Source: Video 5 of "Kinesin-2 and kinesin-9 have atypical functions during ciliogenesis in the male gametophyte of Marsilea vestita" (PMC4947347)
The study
Dry microspores placed in water develop synchronously, and each normally makes 32 corkscrew-shaped spermatozoids with about 140 cilia. The authors add double-stranded RNA at hydration to silence one kinesin at a time, then examine cell division, cell shape, cilia and motility.

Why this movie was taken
It is one of the recordings of live spermatozoids after silencing of MvKinesin-2, the only kinesin-2 found in this gametophyte; kinesin-2 motors elsewhere carry material for building cilia. Imaging is differential interference contrast (DIC), in greyscale, with no fluorescent marker. Cells are in culture medium in a shallow dish with a coverslip bottom, about 11 h after hydration. Single panel. The printed clock runs from 15:32:56.135 to 15:33:17.361, about 21 s; many frames are duplicates, and distinct frames are about 0.08 s apart. No scale bar is shown.

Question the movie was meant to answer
What do the cell body and cilia of a spermatozoid look like after MvKinesin-2 silencing, and how, if at all, does the cell move?

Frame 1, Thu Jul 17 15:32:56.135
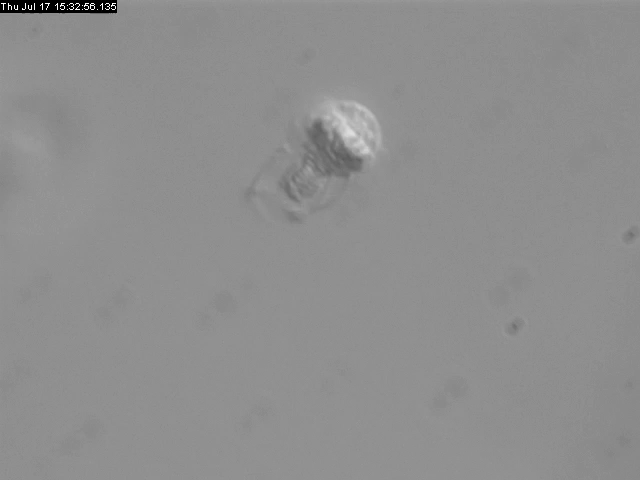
The gamete here is a single fern spermatozoid, a cell normally built as a motile corkscrew. In Marsilea, a microtubule ribbon and the elongated nucleus wind together into a coil. Basal bodies that arise from a blepharoplast line up along it, and each templates a cilium. The coordinated beat of about 140 cilia normally rotates the cell and drives it forward, while leftover cytoplasm, rich in plastids, sits in a rounded vesicle at the rear.

Kinesin-2 elsewhere powers anterograde intraflagellar transport, carrying tubulin and other axonemal parts to the growing tip. Silencing it from hydration therefore asks whether these cilia can still form at normal number and length, whether the body still coils, and whether the cell can swim.

This cell has achieved at least partial coiling: stacked transverse ridges, probably gyres, taper away from a bulky, granular rounded end that is probably the cytoplasmic vesicle. Faint curved filaments arch out around the narrow end, so some cilia appear to have been built despite the treatment. They look sparse, but DIC resolves only those in focus, and fast-beating cilia would blur, so neither number nor length can be judged yet. One frame cannot show whether they beat or the cell moves.

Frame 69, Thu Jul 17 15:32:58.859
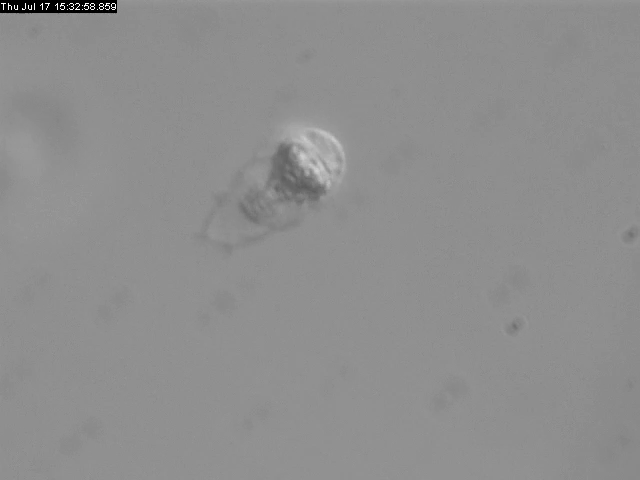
The spermatozoid is motile but does not keep its progress: it travels coil-first by nearly two vesicle diameters in about a second, stalls for about another second, then backs up vesicle-first over more than half that distance. Its long axis barely turns, so this is a reversal along the axis, not a U-turn.

The filaments change between a wide basket, a narrow cone drawn ahead of the coil and an open loop. This suggests flexible, probably beating cilia, some reaching well past the coil tip, so silencing has not abolished ciliary growth here. The granules within the vesicle also change arrangement, consistent with rolling or tilting, and the coil briefly loses focus as the end tips in depth.

Forward thrust probably fails when too few cilia beat in a common wave, or beat direction changes. Flow in the medium or cilia snagging on the coverslip could also explain the return. Whether cilia number is reduced remains unresolved.

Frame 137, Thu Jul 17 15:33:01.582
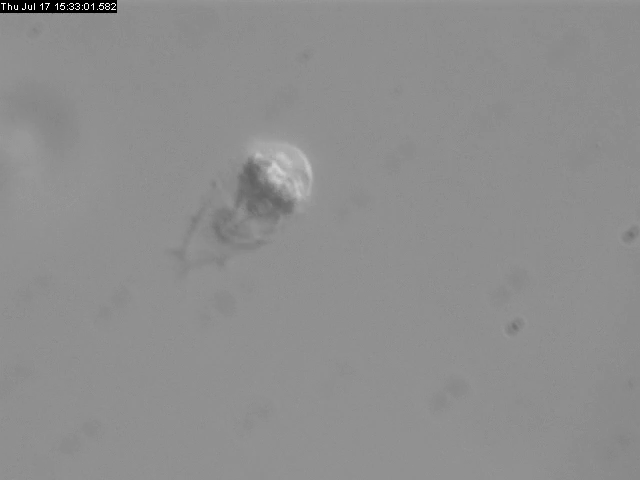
The spermatozoid repeats its back-and-forth cycle, so the earlier reversal was not a one-off. It backs up vesicle-first by nearly another vesicle diameter, then travels coil-first about two diameters over some 1.5 to 2 s, slows, and by this frame has again retreated most of a diameter in under half a second. The coil swings roughly 30° as forward travel begins, then realigns.

Ciliary arrangement changes with direction. During retreat, discernible filaments form an open cone beyond the coil tip; during advance they mostly blur or appear as short patches beside it. Probably the cilia generate thrust together, then lose it or reverse their beat. The cone could instead be passive cilia trailing as the cell moves backward, and elastic recoil from a snag remains possible; the repetition makes a single chance flow less likely.

The vesicle stays attached, and its changing granule pattern suggests rolling. The cilia can evidently move this cell, but without sustained progress; silencing may be why, although no control is shown here.

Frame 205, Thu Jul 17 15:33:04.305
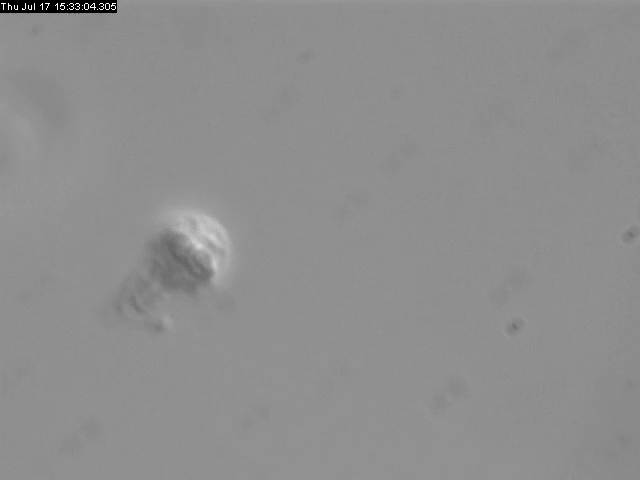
The spermatozoid goes through another cycle, and this time forward travel exceeds retreat. It backs up vesicle-first by about one more diameter in 0.9 s, slowing as it goes, then advances coil-first over 2.5 diameters in 1.8 s, also slowing. It ends about 0.5 diameter beyond its previous furthest point and is still within an advance, so whether it keeps this gain is open.

During retreat the filament cone keeps a similar angular outline for nearly half a second. That need not mean the cilia are idle: in the study's untreated control, a spermatozoid spinning nearly in place also shows sharp, lasting ciliary outlines, so the outline may be the shape of a beating group. In that control, though, the outline lies roughly square across the coil tip, whereas here it is drawn forward into a point. At the turn the coil swings about 20°, to the opposite side from the swing at the previous restart, and the filaments sweep to one side. A heading that tips either way suggests that thrust returns unevenly around a rolling coil. Once forward travel resumes, the cone collapses into blur and short, straight bundles, consistent with power strokes.

At the turn the coil shows several stacked gyres, so coiling is substantial despite the treatment.

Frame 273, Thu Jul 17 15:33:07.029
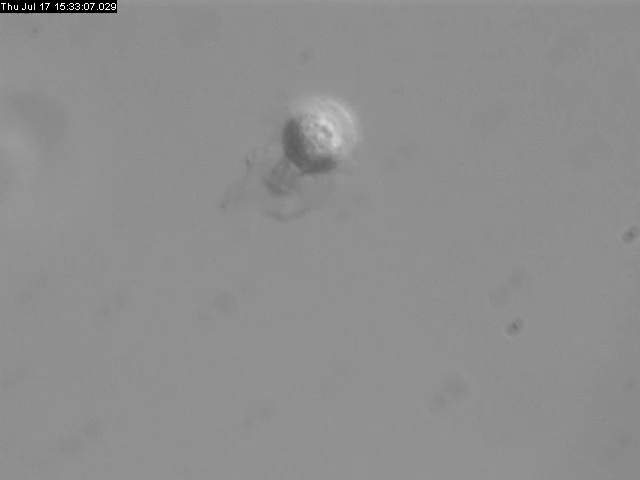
The spermatozoid fails to hold its forward gain. It creeps another 0.6 vesicle diameter coil-first over 0.9 s, then backs up about 2.8 diameters in 1.8 s, fastest early, with a pause of about 0.3 s before a last short step back. This returns it to within about a quarter of a diameter of where the recording began, with almost no sideways drift.

At this scale viscosity stops a cell almost at once when force ends, so something must drive so long a retreat. Reversed or miscoordinated beating is plausible. Local flow, or recoil of an unseen elastic attachment, remains possible, since the cell retraces all of its recent advance along one line. A blurred body at the edge of the field keeps its place throughout, so the retreat is not a movement of the dish.

Long cilia reach well past the coil tip as it retreats. Their envelope changes from a sharply bent cone to a rounded loop, then an open basket, so here they are not held rigidly; active bending and passive drag both fit. Stacked gyres show clearly in the narrow coil, which keeps nearly the same heading. Growth of at least some cilia is therefore well supported, and the visible deficit is in sustained directional swimming.

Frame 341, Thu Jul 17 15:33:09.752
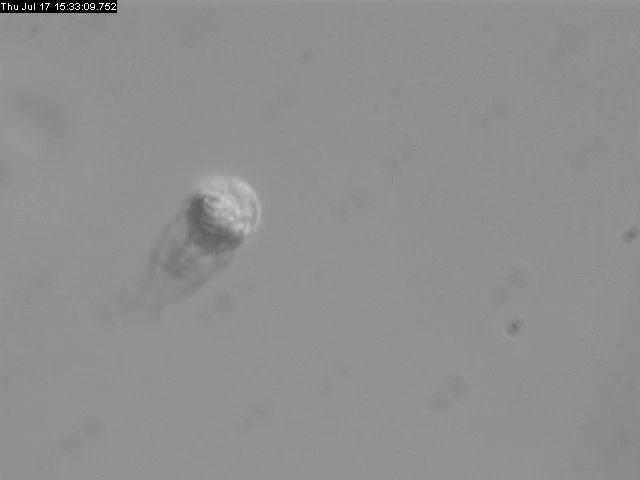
The spermatozoid completes another power-and-fail cycle. It restarts coil-first, covers about 2.7 vesicle diameters at a fairly steady pace over 1.8 s, almost stalls for half a second, then backs up nearly a full diameter in under 0.45 s, faster than it advanced.

As forward travel resumes, the coil swings about 30°, to the side opposite its swing at the 02.6 turn, and the cilia gather into a thick, curved bundle, then straight ones around the tip, consistent with active bending and uneven thrust. In retreat they extend beyond the coil tip in a long, smooth, tapering sheaf, as expected of cilia dragged behind a reversing cell. A sharp outline alone does not prove that they are passive, because the study's spinning control shows sharp ciliary outlines too, so passive drag and an altered beat both remain open. A stall followed by sudden return also fits recoil from an elastic tether, but none is visible.

A broad ridge, probably a posterior gyre, wraps the front of the vesicle, as similar bands do in the control spermatozoid, so coiling reaches around this end too. Its changing orientation supports rolling.

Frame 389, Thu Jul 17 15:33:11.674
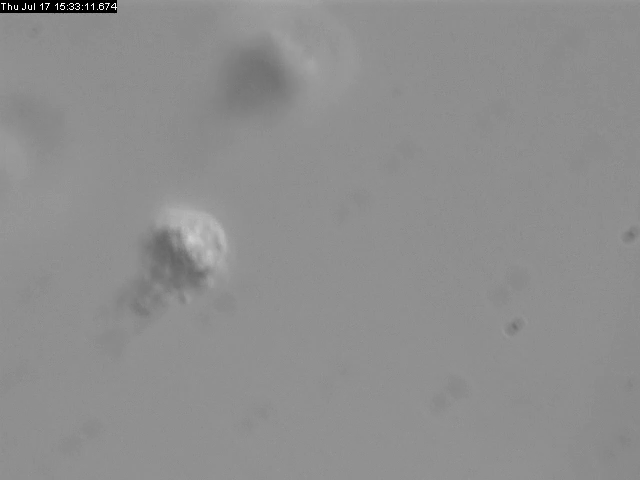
The spermatozoid finishes its retreat and regains coordinated forward drive. It backs up about 1.2 more vesicle diameters in 0.64 s, slowing markedly, then turns and advances coil-first by nearly two diameters in just over a second, keeping a steady pace once under way. It ends about 0.6 diameter ahead of where this interval began, and this turn came about half a diameter short of where the previous retreat ended.

During retreat, long cilia hold a pointed, bent basket around the narrow anterior coil, which fits drag on a reversing cell but could also be the shape of an altered beat. The axis swings only slightly at this turn. The basket then gives way to a short, straight bundle and later blur, consistent with renewed forward beating. The whole field defocuses at the turn, since a still body at the edge blurs at the same moment, so the cell need not have changed depth.

A second large body, probably another spermatozoid at a different depth, drifts into view. It hesitates while our cell keeps advancing, then follows the same direction over a shorter distance, so it only weakly argues against one shared flow.

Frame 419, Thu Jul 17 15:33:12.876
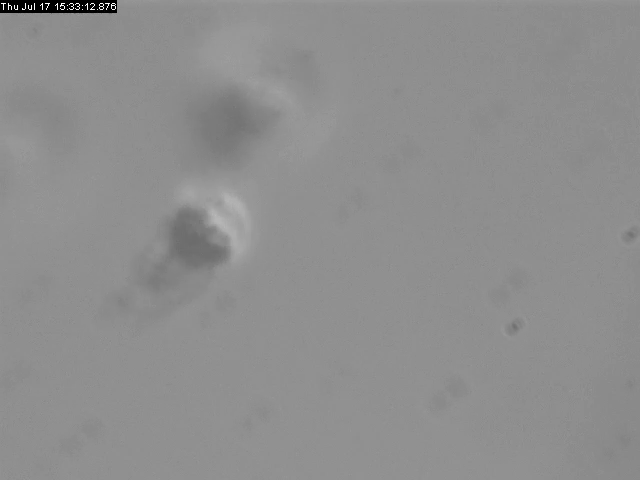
The spermatozoid loses forward thrust again. It creeps coil-first by about half a vesicle diameter over 0.6 s, slowing almost to nothing, then reverses along nearly the same axis. This retreat starts gently and accelerates: of about 0.9 diameter covered vesicle-first, well over half comes in the last 0.2 s, leaving the cell slightly behind its starting point.

The cilia open into a broad loop as backing begins, then form a long, tapering envelope ahead of the coil as it speeds up; drag on passive cilia and a changed beat both fit. A tether stretched by swimming should recoil fastest once thrust stops abruptly, so the slow onset suggests thrust faded gradually, or that the cilia actively reversed their beat. The blur that ends the interval also affects the still body at the edge of the field, so it reflects a moving focal plane and says little about the cell's depth.

The neighbouring body keeps drifting in this cell's former forward direction while this cell backs up. That strengthens the case against one shared flow, although its different depth leaves local flow possible.

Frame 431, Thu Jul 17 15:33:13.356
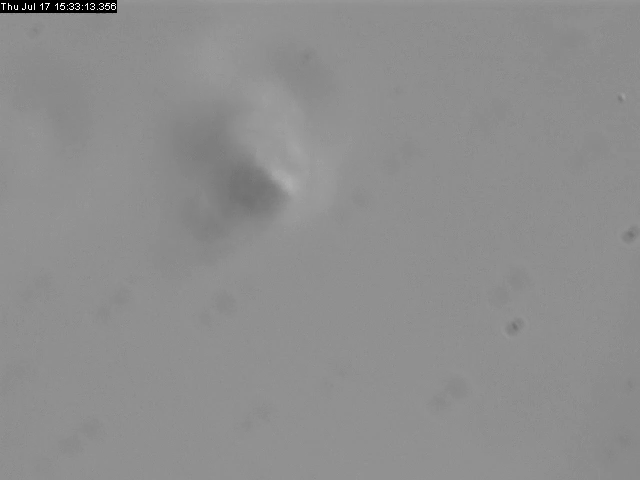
The spermatozoid continues its retreat, then loses speed while the image goes out of focus. It travels vesicle-first by about one more diameter, most of it in the first 0.3 s, and almost stops by the end. The neighbouring body and a still, blurred body at the edge of the field soften at the same moment, so the focal plane has probably been moved; the blur is not evidence that this cell swam toward or away from the viewer. Position is less certain while the outline is this soft.

With its slow start, this retreat now has a rise, a plateau and a decline. A ciliary drive that builds and fades would fit that better than simple recoil, but drag from local flow remains possible. Ciliary form cannot test this, because the coil and filaments blur together.

The second body still moves opposite to this cell, and their outlines come to overlap. Contact or hydrodynamic interaction could contribute to the stop, but their relative depths are unknown and earlier stalls occurred without such a neighbour in view.

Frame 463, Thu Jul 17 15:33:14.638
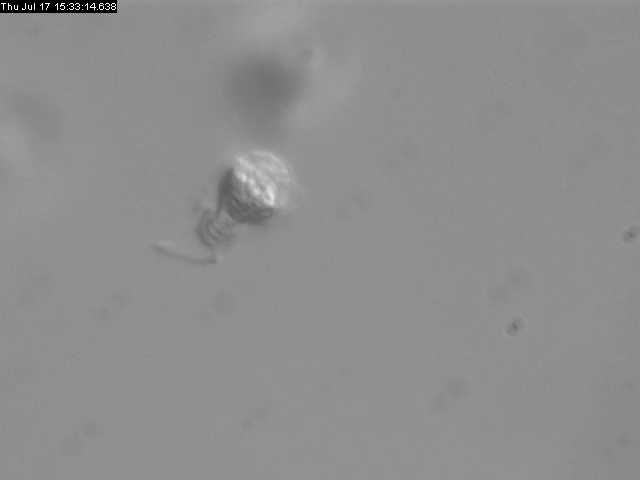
The spermatozoid regains forward drive, but weakly. As it returns to focus it backs up another third of a vesicle diameter, so the near-stop in my last note was only a pause. By 13.8 s it has turned, and it then advances coil-first about 0.7 diameter in 0.84 s, slower than most earlier advances. The coil again swings roughly 20° at the turn and later swings partly back, suggesting uneven thrust around it.

The cilia change from a sharply bent envelope ahead of the coil to short blurred patches, then to a thin kinked outline and a single straight bundle across the tip. This fits passive trailing followed by resumed beating, with the cilia moving as groups, though unresolved ones may be beating too. Four or five gyres stay regularly stacked, again supporting substantial coiling.

The second body separates cleanly, so the cells did not stick. It moves away by over a diameter, then seems to turn back. If it is another spermatozoid, interrupted swimming may not be unique to this cell.

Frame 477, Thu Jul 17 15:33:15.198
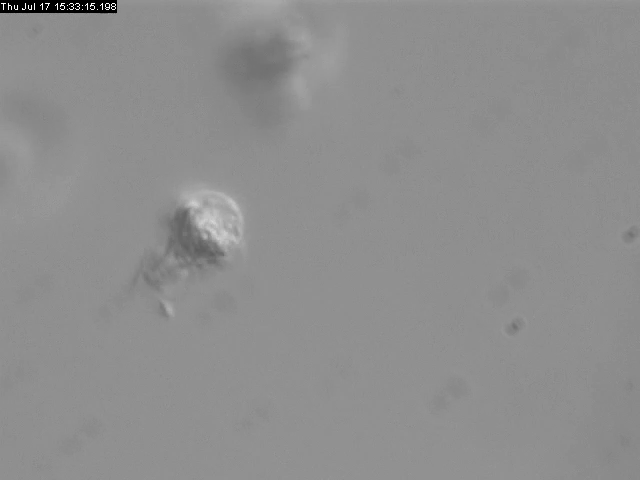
The spermatozoid's forward drive strengthens. It covers about 0.9 vesicle diameter coil-first in 0.56 s, roughly twice the previous pace and close to its better earlier advances. After a slow first step, its speed stays fairly even, as expected when ciliary thrust continuously balances viscous drag.

The cilia change form between nearly every pair of distinct images. The bundle across the coil tip splits faintly, arches around the coil, extends ahead as a single strand, then gives way to side arcs and a short tip bundle. This fits active, grouped beating, but sampling is too coarse to give beat frequency or prove a coordinated wave. The granules shift while a smoother crescent stays at the vesicle's rear edge, suggesting eccentrically packed cytoplasm in a rolling cell.

The second body briefly moves toward this cell, then away while this cell keeps advancing. Its turn is out of step with this cell's motion, again weakening a shared-flow explanation. Whether this cell's gain lasts remains open.

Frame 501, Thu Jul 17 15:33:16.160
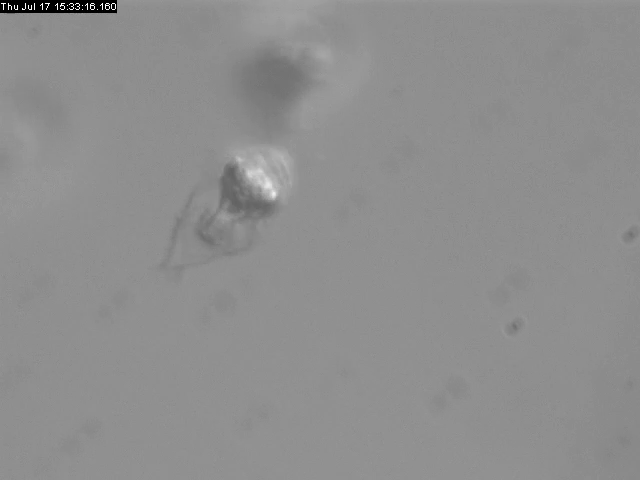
The spermatozoid does not keep its gain. Forward drive fades over 0.3 s, moving it only about another third of a vesicle diameter; after a brief turnaround it backs up about 1.1 diameters in half a second, slowly at first, then several times faster. This again fits fading thrust better than abrupt release of a stretched tether.

Cilia first form a rounded loop around the coil tip, then short blurred patches. As retreat speeds up, they become a pointed envelope reaching well beyond the coil, with a similar but wider outline 0.16 s later. Drag on the backing cell would draw cilia forward in this way. The spinning control also shows sharp ciliary outlines, however, so these cilia may still be beating as a group whose overall shape changes slowly, and reversed beating cannot be excluded.

During the slow phase, parallel ridges cross the front of the rounded body, again fitting posterior gyres that overlap part of the vesicle.

The second body barely moves during this retreat, again arguing against shared flow.

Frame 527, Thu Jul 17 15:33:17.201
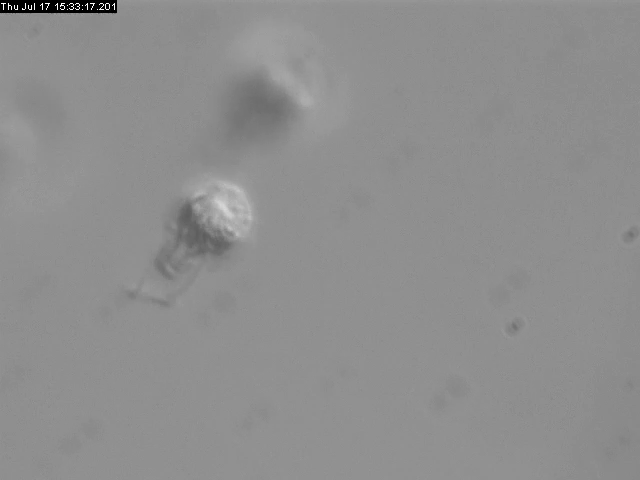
The spermatozoid's retreat fades and coordinated drive returns abruptly. It backs up another 0.6 vesicle diameter in 0.36 s, slowing, then advances coil-first about 1.3 diameters in 0.7 s, fastest in the first 0.16 s and slower toward the end. At the turn the coil swings about 30° to one side, the opposite side from the large swing at the 07.2 restart, then returns to nearly its original heading. Thrust probably resumes unevenly around the coil, on a side that differs with how far the cell has rolled.

During retreat the cilia keep a narrowing, pointed envelope. As the cell restarts they give way to blur, a single bundle jutting sideways from the tip, then short splayed filaments, consistent with renewed beating. A sharply kinked outline then reappears ahead of the coil while the cell still makes net progress, so such an outline is not a sign of passive trailing; some cilia may be actively held or bent, or may be beating as a group.

Regular gyres run from coil to vesicle, confirming substantial coiling. The second body also drifts this way, but later and less. Long cilia and motility thus persist here; sustained progress does not.

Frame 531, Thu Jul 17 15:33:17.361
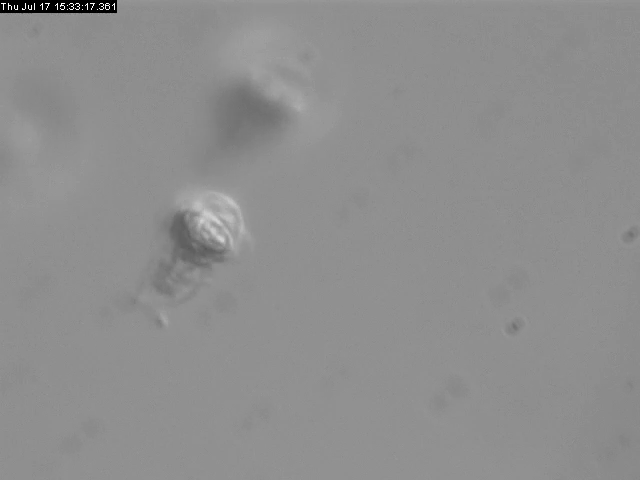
The spermatozoid is still driving forward as the recording ends, moving coil-first by about a quarter of a vesicle diameter in 0.16 s, close to its better earlier pace. The kinked ciliary outline travels with it: its bend stays about the same distance ahead of the coil while the strand crossing the front fades. Long cilia held in front of an advancing cell cannot simply be trailing. Thrust probably comes from other cilia, blurred along the body, or from beating within the group that makes this outline.

Within the vesicle, the granular face gives way to a smooth rear crescent bordered by curved parallel ridges. This fits a rolling cell with off-centre cytoplasm and posterior gyres overlapping the vesicle, though a focal shift could contribute.

The second body moves the same way, somewhat less far, so shared flow cannot be excluded here. After silencing, this cell has a coil, long cilia and motility, but each advance before this one ended in a stall and retreat; cilia number and the cause remain unresolved.

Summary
A Marsilea spermatozoid moves by the beat of cilia anchored along a coiled microtubule ribbon and nucleus. Kinesin-2 drives transport toward growing ciliary tips in other cells, for example in Chlamydomonas [PMC7652414]. After its silencing, this cell still has a stacked coil, an attached cytoplasmic vesicle and long cilia.

The cell shuttles along one line, alternating coil-first advances with vesicle-first retreats; a full cycle takes about 3 to 4 s and sideways drift stays under half a vesicle diameter. Advances run at about 56.3 to 57.1, 59.5 to 00.9, 02.5 to 05.3, 07.2 to 09.1, 10.6 to 12.1, 13.8 to 15.4 and 16.6 to the end. Retreats run at 58.2 to 59.5, 01.0 to 02.5, 05.3 to 07.2, 09.3 to 10.5, 12.6 to 13.8 and 15.7 to 16.5. Most runs cover about 1.5 to 2.5 diameters, and the longest about 3.

The cell returns almost to its starting point at 02.5 and again at 07.2. Later turns come about 0.7 diameter ahead of it. The last frame lies about 2.2 diameters ahead only because the recording stops during an advance. The cilia change from blur and bundles during advances to loops and pointed baskets mainly during retreats.

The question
The movie answers partly. The body is substantially coiled, with stacked gyres leading to, and partly over, a rounded, granular vesicle (56.135, 17.361). Cilia are present and extend well beyond the coil tip (56.135, 12.876, 17.361). The cell moves, but nearly every advance is undone by a retreat.

In the study's untreated control (Video 2), a spermatozoid spins nearly in place, within about one vesicle diameter over its first 6 s. Its coil is similarly stacked, and its ciliary outline lies roughly square across the coil tip. This cell differs in shuttling over up to 3 diameters and in its forward-pointing basket. With one cell of each kind here, silencing is a possible cause, not a proven one.

DIC at this sampling cannot establish cilia number, full length or beat frequency. The sharp specks are dirt on the optics, shared with other recordings, so they report neither flow nor depth. A blurred body at the edge that keeps its place excludes movement of the dish, and it blurs together with the cell near 10.6 and 13.3, so those losses of sharpness are focus shifts.

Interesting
1. *Repeated reversal along one line, with the coil swinging up to about 30° at several restarts, to one side near 59.6 and 07.2 and to the other near 02.6 and 16.7.* Thrust may fade and return unevenly around a rolling coil. Reversed beating or local flow remains possible, and the bounded, straight path also fits an unseen tether, although the slow start of some retreats fits that less well. The reversals are certain, the cause is not. High-speed imaging with tracer beads, beside controls, would separate these.

2. *A sharp, kinked ciliary outline can lie ahead of the coil during retreat and during advance (17.2 to 17.361).* It could be stiff or inactive cilia, or the overall shape of a beating group, since a spinning control also shows sharp outlines, with bright patches near their ends like the short patches seen here (04.305, 15.198). Its forward-pointing form may be what differs. Imaging at several hundred frames per second and electron microscopy of axonemes would test this.

3. *A second body, probably another spermatozoid, also reverses.* It moves with the coil's heading until about 13.4, then back by about 1.5 diameters by 14.5, partly out of step with this cell. That argues against one shared flow and suggests that interrupted swimming is not unique to this cell, but it is never in focus, so its identity is a guess. Tracking many cells in knockdown and control dishes would settle it.

